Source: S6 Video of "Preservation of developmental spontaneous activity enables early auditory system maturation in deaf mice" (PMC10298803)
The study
The authors delete Cx26 (gene Gjb2, often mutated in congenital deafness) from supporting cells of the cochlear sensory epithelium, and examine activity in the cochlea and in auditory centres of the brain before and after hearing onset.

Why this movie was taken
It is part of the comparison of cortical responses to sound at P21. Two-photon imaging, in awake head-fixed mice, of layer 2/3 of primary auditory cortex. Neurons express GCaMP6s (brighter when calcium rises), shown in a blue-green-yellow colour scale. Left column: control (Gjb2fl/fl); right column: Cx26 cKO (Tecta-Cre;Gjb2fl/fl). Rows, by printed label: 4, 12 and 48 kHz (the caption says 3, 12 and 48 kHz). Amplitude-modulated tones last 0.3 s at 90 dB SPL. Acquired at 15 Hz (about 67 ms per image), played at 4 frames per second; no clock visible in the frames supplied. Scale bar 250 µm. The last frame supplied shows no labels or column divider, so whether the layout holds throughout is unsure.

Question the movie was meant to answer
How do neurons in auditory cortex respond to tones of different frequencies in control and Cx26 cKO mice, when, and where in the field?

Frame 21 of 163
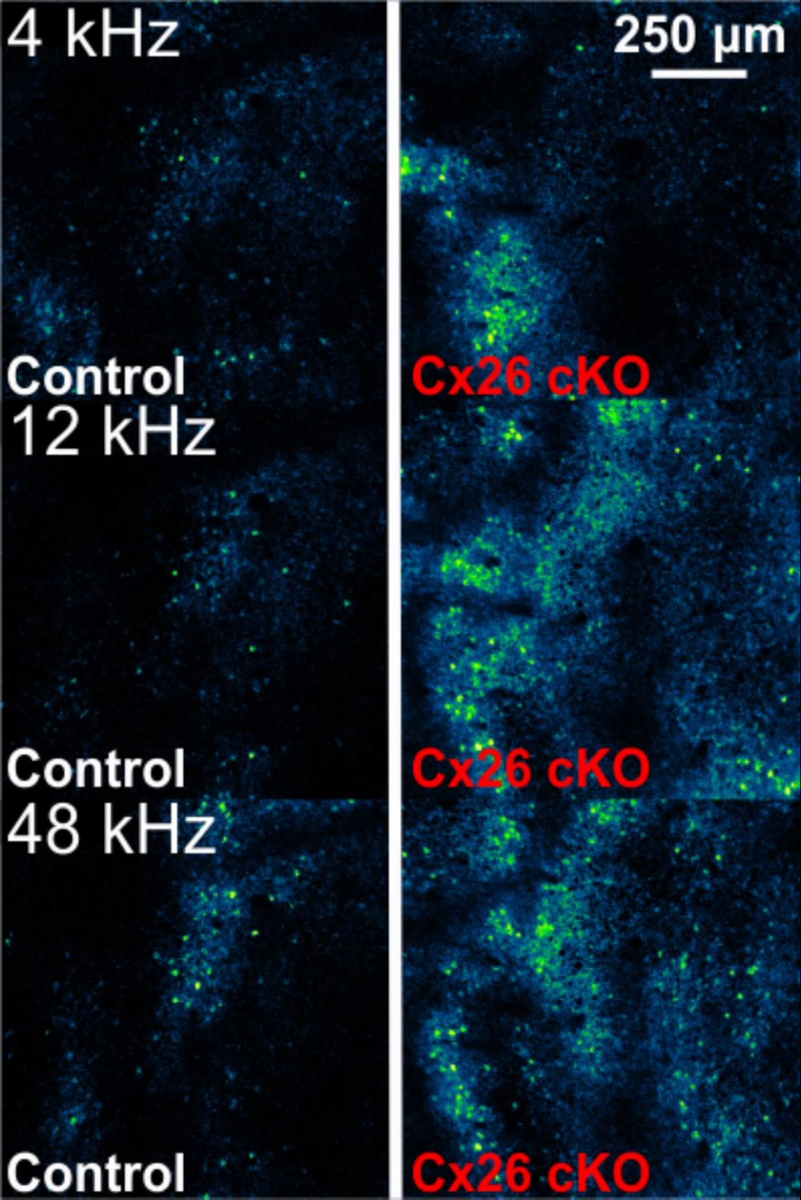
Layer 2/3 neurons of primary auditory cortex sit at the end of a chain that starts in the cochlea: hair cells turn sound into transmitter release, and spiral ganglion neurons relay it through brainstem, midbrain and thalamus, preserving a frequency map. Cx26 gap junctions couple the cochlear supporting cells around the hair cells. The deletion targets those cells, so cortical neurons in the cKO probably differ because of altered input and their adaptation to it. The tones probe which cortical territories each frequency recruits, and how strongly.

This first labelled view follows a title card, so it may be a summary map rather than one moment of activity. In it, cKO neurons and surrounding neuropil carry strong GCaMP6s signal. Their territory differs by frequency: compact patches at 4 kHz, but several patches and broad bands at 12 and 48 kHz. Frequency-ordered input therefore probably still reaches the cKO cortex. Control neurons carry less signal, with a compact group at 48 kHz, a fainter loose cluster in about the same place at 12 kHz, and faint patches at 4 kHz.

One image cannot tell onset from decay. The stronger cKO signal could reflect raised central gain after weakened cochlear input, but indicator expression, arousal or field placement could also differ between the mice.

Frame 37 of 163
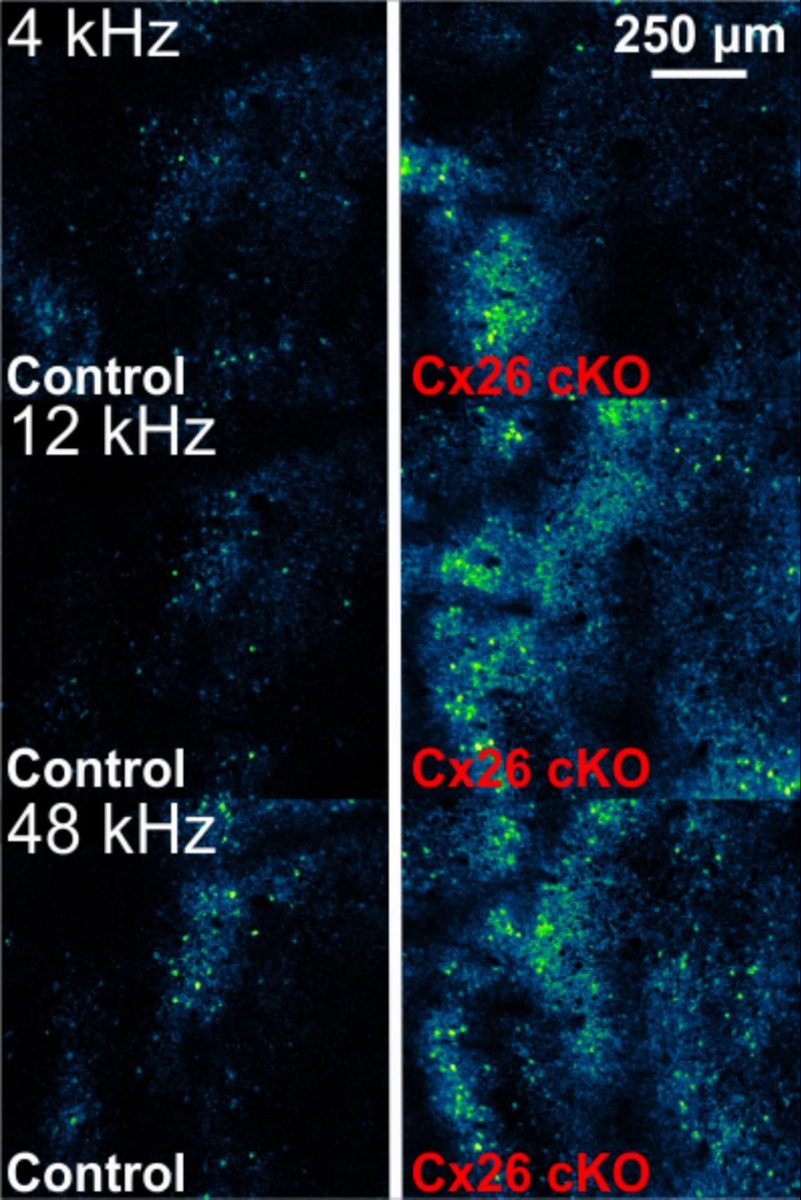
Neither cortex shows any calcium dynamics over this interval: the same neurons and neuropil patches hold the same GCaMP6s signal in all six panels, with no cell joining or dropping out. If these were live images at 15 Hz, 16 of them would span about 1.1 s. In other cortical recordings, that is long enough for GCaMP6s signals to rise or partly decay after a 0.3 s tone, and awake neurons also fire spontaneously. Since even the fine speckle does not flicker, this is a held still, probably a summary of the responses, rather than sustained firing.

The spatial contrast stands, with broader, stronger signal in the cKO and sparser signal in the control. This stretch says nothing about response onset, duration or adaptation, and so cannot test the raised-gain idea.

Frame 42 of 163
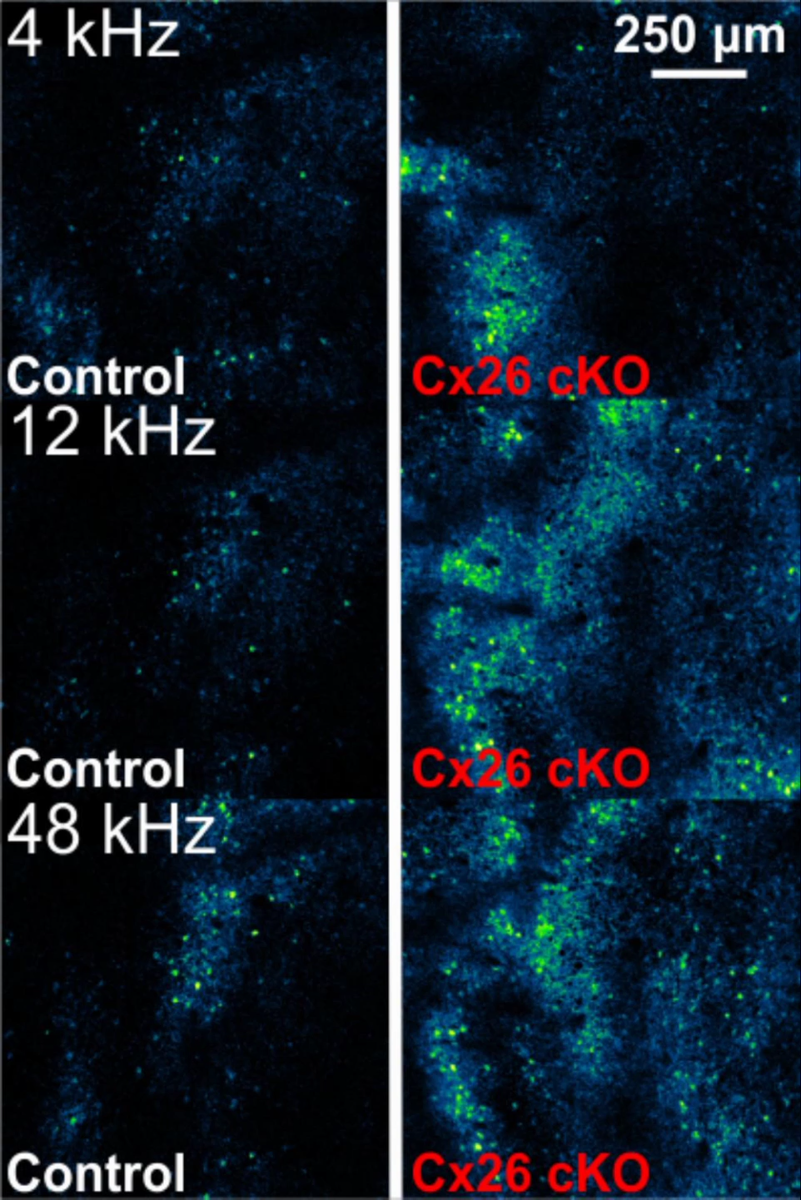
Cortical neurons show no change in either genotype. The same cell bodies and neuropil patches keep the same GCaMP6s signal, and even the faintest control cells at 12 kHz neither brighten nor fade. Real calcium transients would probably have begun to decay and spontaneous firing would have lit other cells, so this again fits a held summary image, and says nothing about when neurons respond.

The static map still carries information about place. In the control, a loose group of cells and neuropil at 12 kHz occupies about the same place as the much stronger compact group at 48 kHz, and several bright cells match between the two panels. If the panels show one registered field, some of those cells may be broadly tuned, or may simply have high resting fluorescence. In the cKO, the 12 and 48 kHz territories also share ground, but their maps are less alike than the control pair, and the 4 and 48 kHz maps hardly resemble each other. The cKO therefore recruits more cortex without an obvious loss of frequency-specific layout. Even in normal ears, 90 dB tones excite long stretches of the cochlea, so some overlap is expected.

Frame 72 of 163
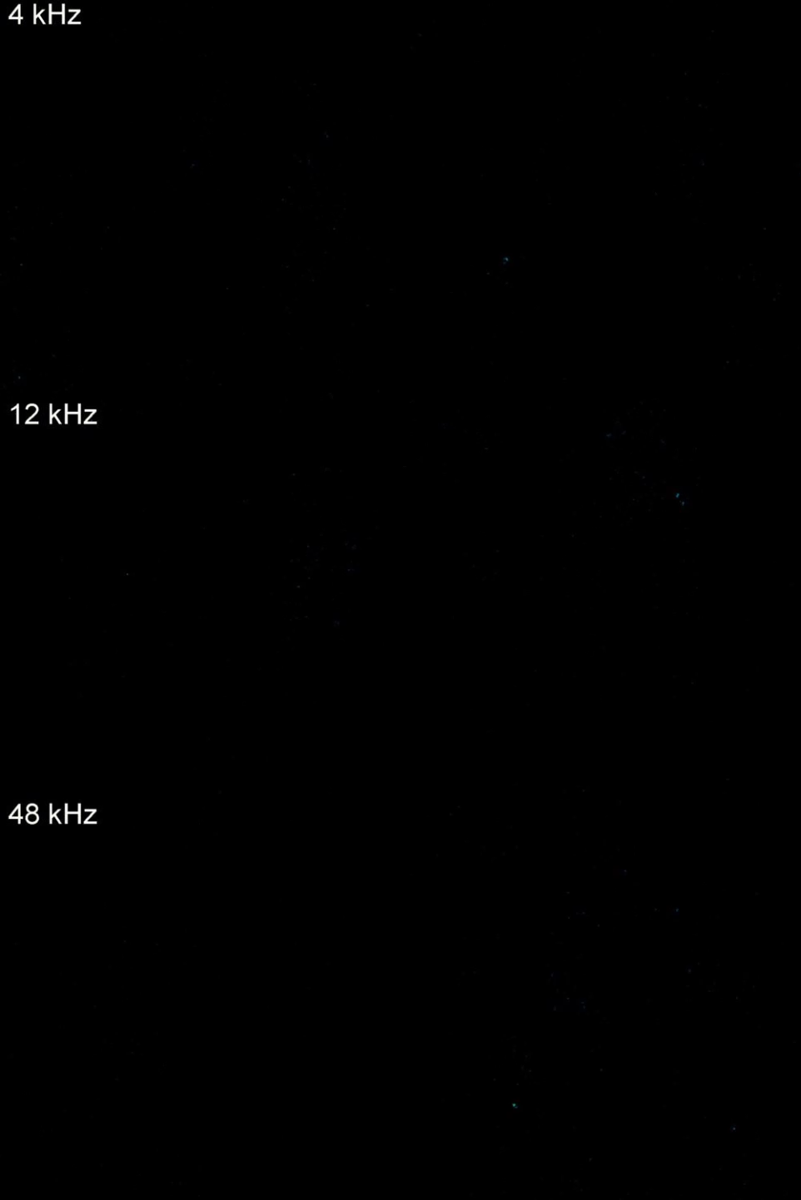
Layer 2/3 neurons settle from small local bouts of activity into a quiet baseline, in both genotypes. As the held image gives way to live imaging, neurons and neuropil glow weakly in a control patch beside the 48 kHz group, in part of the cKO 48 kHz territory and in a small cKO group at 12 kHz. These fade over roughly 0.7 s, if each frame is one 67 ms image. Meanwhile a separate control patch at 4 kHz brightens and fades within about half a second. No frequency label is on, so these are probably spontaneous bouts, although they could follow an earlier, unseen trial.

For a few images all six panels then go completely dark. Living tissue does not lose all its signal at once, so a baseline has probably been subtracted, and the darkness means no rise above that level rather than no firing. Now the frequency labels return and only a few isolated cells show calcium above baseline, mostly in the cKO.

The early bouts are of similar, low strength in control and cKO. That gives no sign of widespread ongoing hyperactivity in the cKO, while raised gain during tones remains untested.

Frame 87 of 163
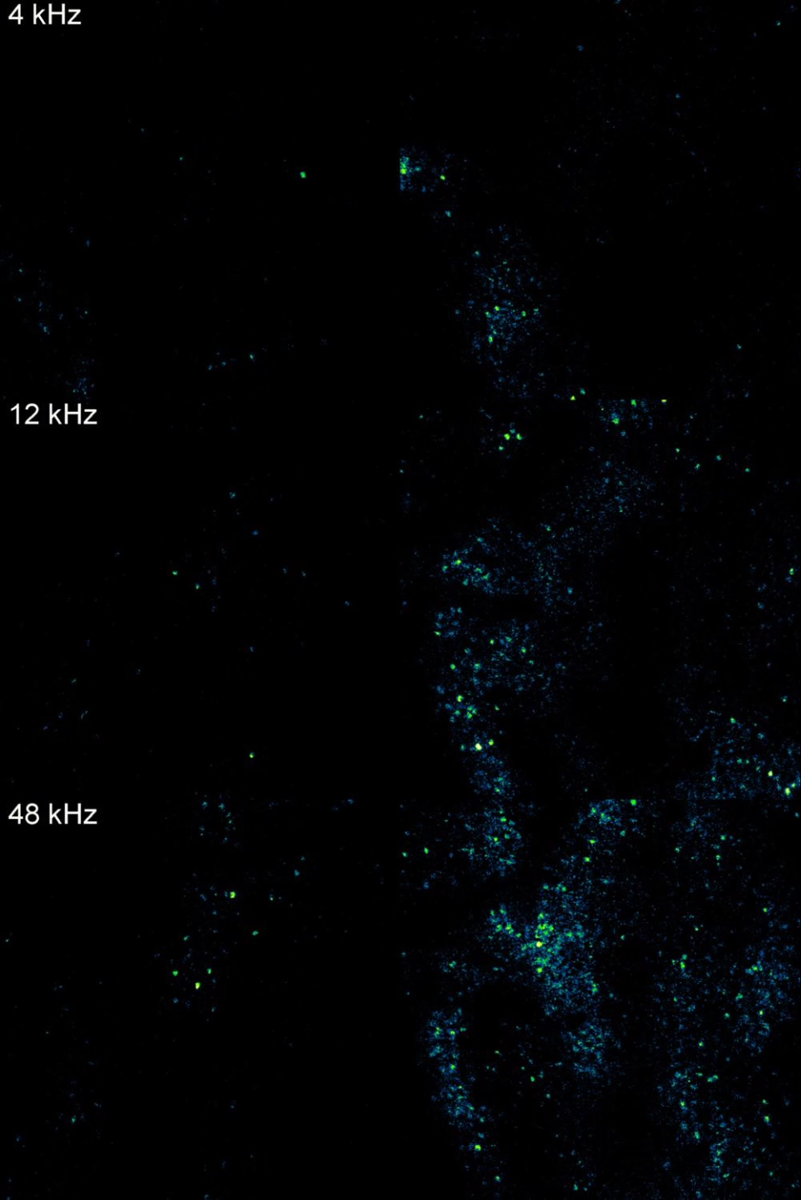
Sound-driven input has now recruited layer 2/3, and the response is already fading. The frequency labels stay on through this interval and probably mark the sound, though their 1.1 s exceeds the stated 0.3 s tone, so tone offset is uncertain. In the cKO, neurons and neuropil light up together in patches at 4 and 12 kHz within about 0.2 s of label onset, peak at about 0.5 s if each frame is one 67 ms image, then dim. Such clustered, time-locked recruitment fits shared thalamic drive amplified by local excitation. The patches match the held maps, which therefore showed evoked responses rather than resting fluorescence.

At 48 kHz the cKO response as a whole comes about 0.2 s later than at 4 and 12 kHz. Within it, the central patch rises only some 30-80 ms after the side band and they peak almost together, so the delay belongs to the whole panel. Slower recruitment could explain it, or the separate recordings may be aligned differently.

Control responses are sparser and weaker, clearest as a compact 48 kHz group, with a fainter cluster in the same place at 12 kHz and patches at 4 kHz. At its height, activity covers about 16, 47 and 49% of the cKO field at 4, 12 and 48 kHz, against roughly 4, 3 and 8% in the control. This is consistent with raised central gain, although imaging field or indicator expression could contribute. GCaMP6s kinetics slow the fade, so it does not measure how long neurons fired.

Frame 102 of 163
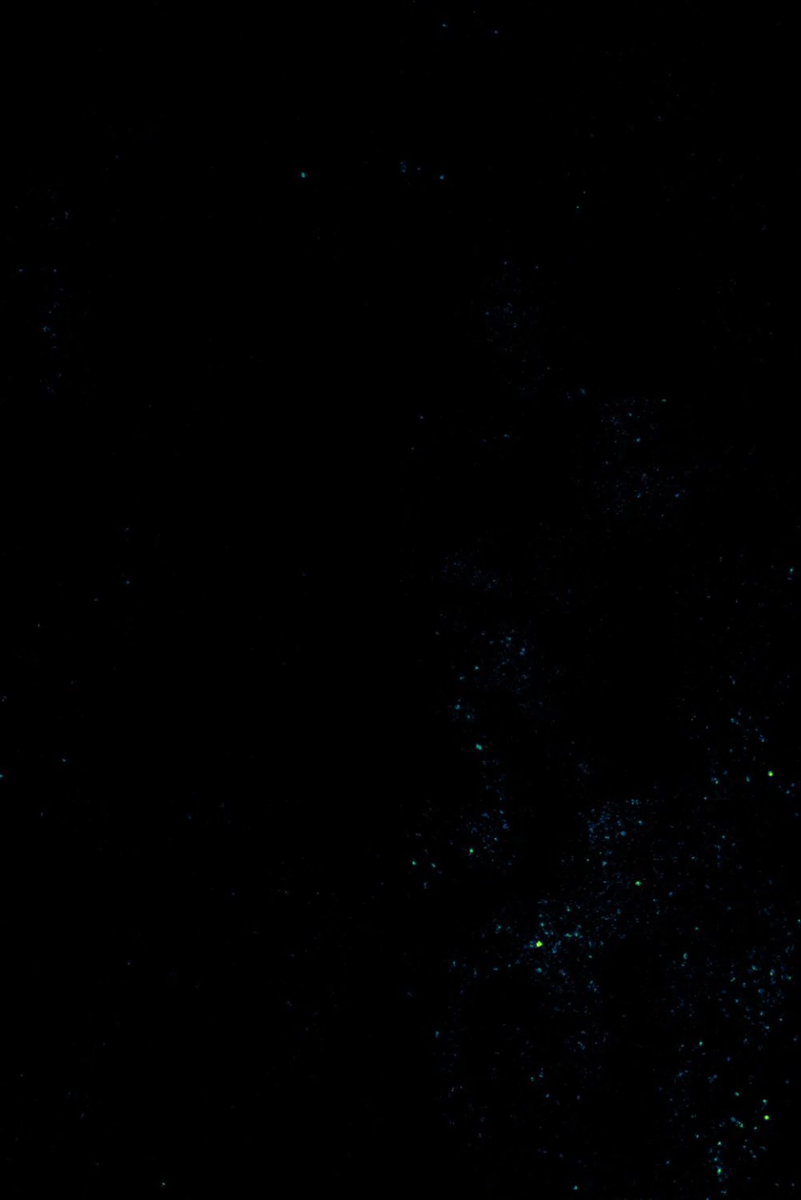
Layer 2/3 is returning to quiet after the tone response. Firing across the recruited population has probably dropped sharply, leaving calcium clearance and GCaMP6s unbinding to set much of the fade. GCaMP6s signal falls fastest over roughly the first half second, then more slowly over the second half, if each frame is one 67 ms image. In other cortical recordings, GCaMP6s decays over similar times, so lingering glow does not require ongoing spiking.

In the cKO, the 4 kHz patch nearly vanishes while parts of the 12 and 48 kHz territories remain. At 48 kHz, the narrow band beside the central patch fades sooner than the central core and the territory on its other side. One core cell stays bright as its neighbours dim, perhaps through a larger calcium load or continued firing.

Control cells at 48 kHz disappear sooner, but weaker peaks also reach the display floor earlier, so this does not show that cKO responses truly last longer. No second broad wave appears.

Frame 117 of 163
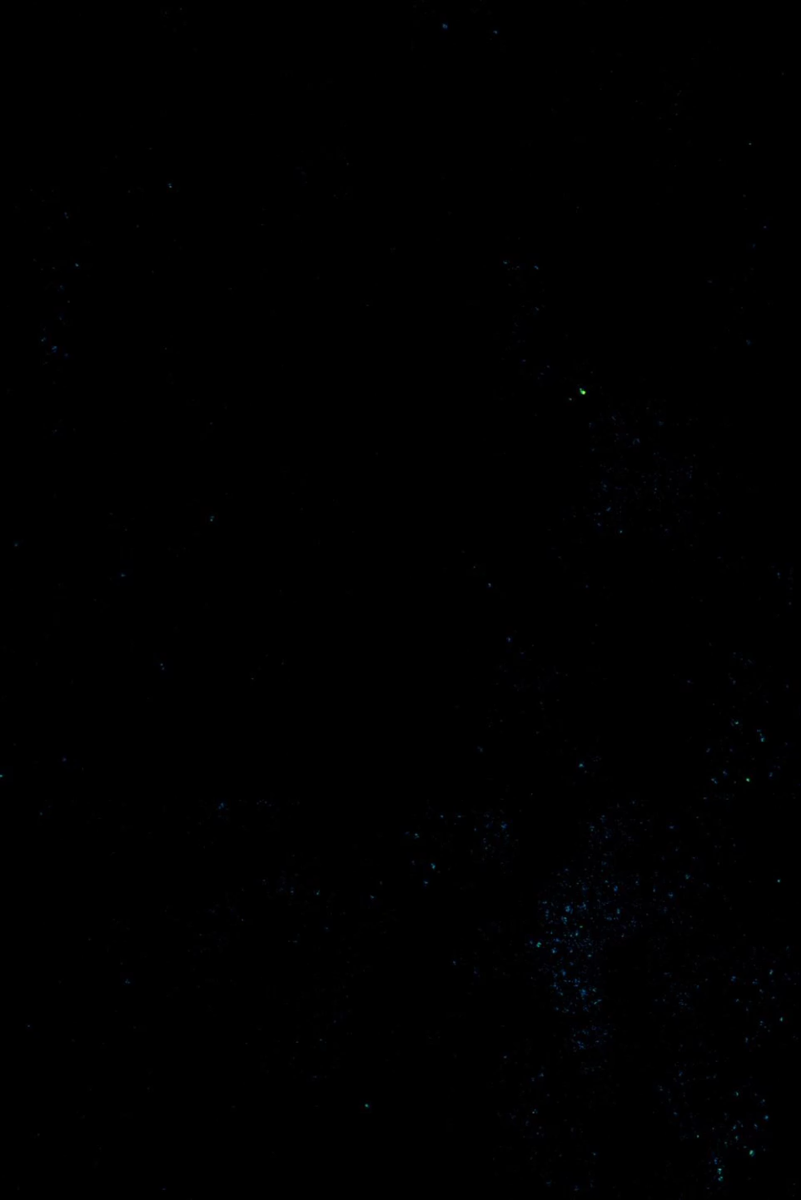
Most of the recruited layer 2/3 population keeps returning to quiet, but cKO neurons in the 48 kHz territory do not simply decay. Within the central patch, neuropil and cell bodies brighten modestly along a diagonal band over the first third of a second and fade over the next half second. The adjoining lower part, which had dimmed, then roughly doubles its signal over the last quarter second and is still bright now. GCaMP6s unbinding cannot raise signal, and the cells hold their positions, so these are probably small bouts of renewed local firing, driven by recurrent or spontaneous activity. My description of a steady fade therefore needs amending for this patch, although the rebound stays local.

The bright core cell dims with a delay, so a large calcium load remains plausible. At 12 kHz, most cKO signal disappears. At 4 kHz, one cKO cell outside the faded patch, which had also been active during the tone, brightens again and stays lit, probably firing on its own.

Control cortex remains sparse, but it is not wholly quiet: at 48 kHz, faint neuropil beside the tone-driven group brightens and fades again. That is the patch that was active before the tone and that the tone itself barely drove, so this is probably spontaneous.

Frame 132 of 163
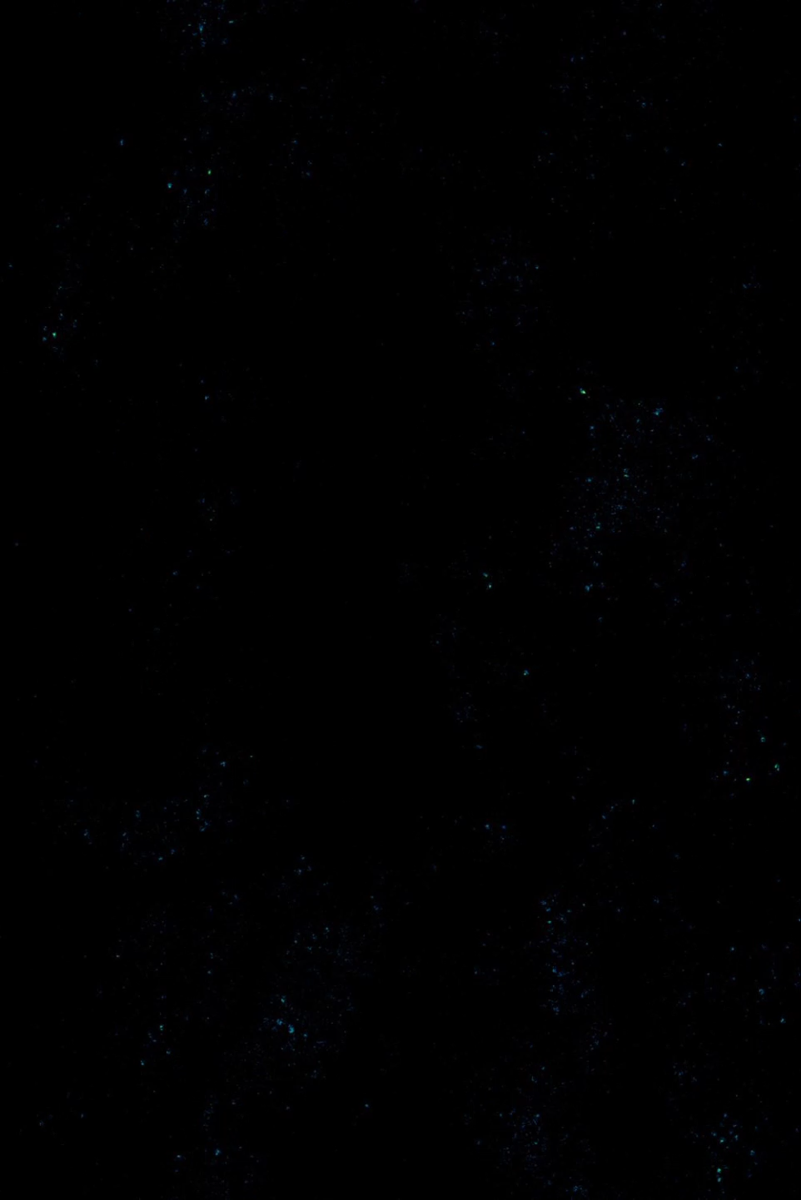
Layer 2/3 becomes active again in both genotypes, and this time control neurons take a clear part. The rise is staggered: a control patch at 4 kHz starts to brighten early in the interval while other panels still dim. Over roughly the next 0.4 s, control neuropil and cell bodies light up in clusters at 4 and 48 kHz, and the faded cKO patch at 12 kHz rekindles before it starts to dim. At 48 kHz in the control, a patch at the field edge and part of the tone-driven group brighten first; as they fade, the group beside them grows brighter.

GCaMP6s unbinding cannot produce these rises, so neurons must be firing anew. No frequency label is on. The group beside the 48 kHz cells and the early 4 kHz patch are places that also lit up before the tone, as is the rekindled cKO 12 kHz patch. This favours spontaneous local bouts over a response to another tone, although near-coincidence across panels leaves a shared trial event or late rebound possible.

In the cKO at 48 kHz, a patch below the central one brightens, while the centre flickers up only slightly. The renewed rise is of similar size in the two genotypes overall, unlike the tone response. If it is spontaneous, the cKO excess is tied mainly to sound, as expected for raised evoked gain rather than general hyperactivity.

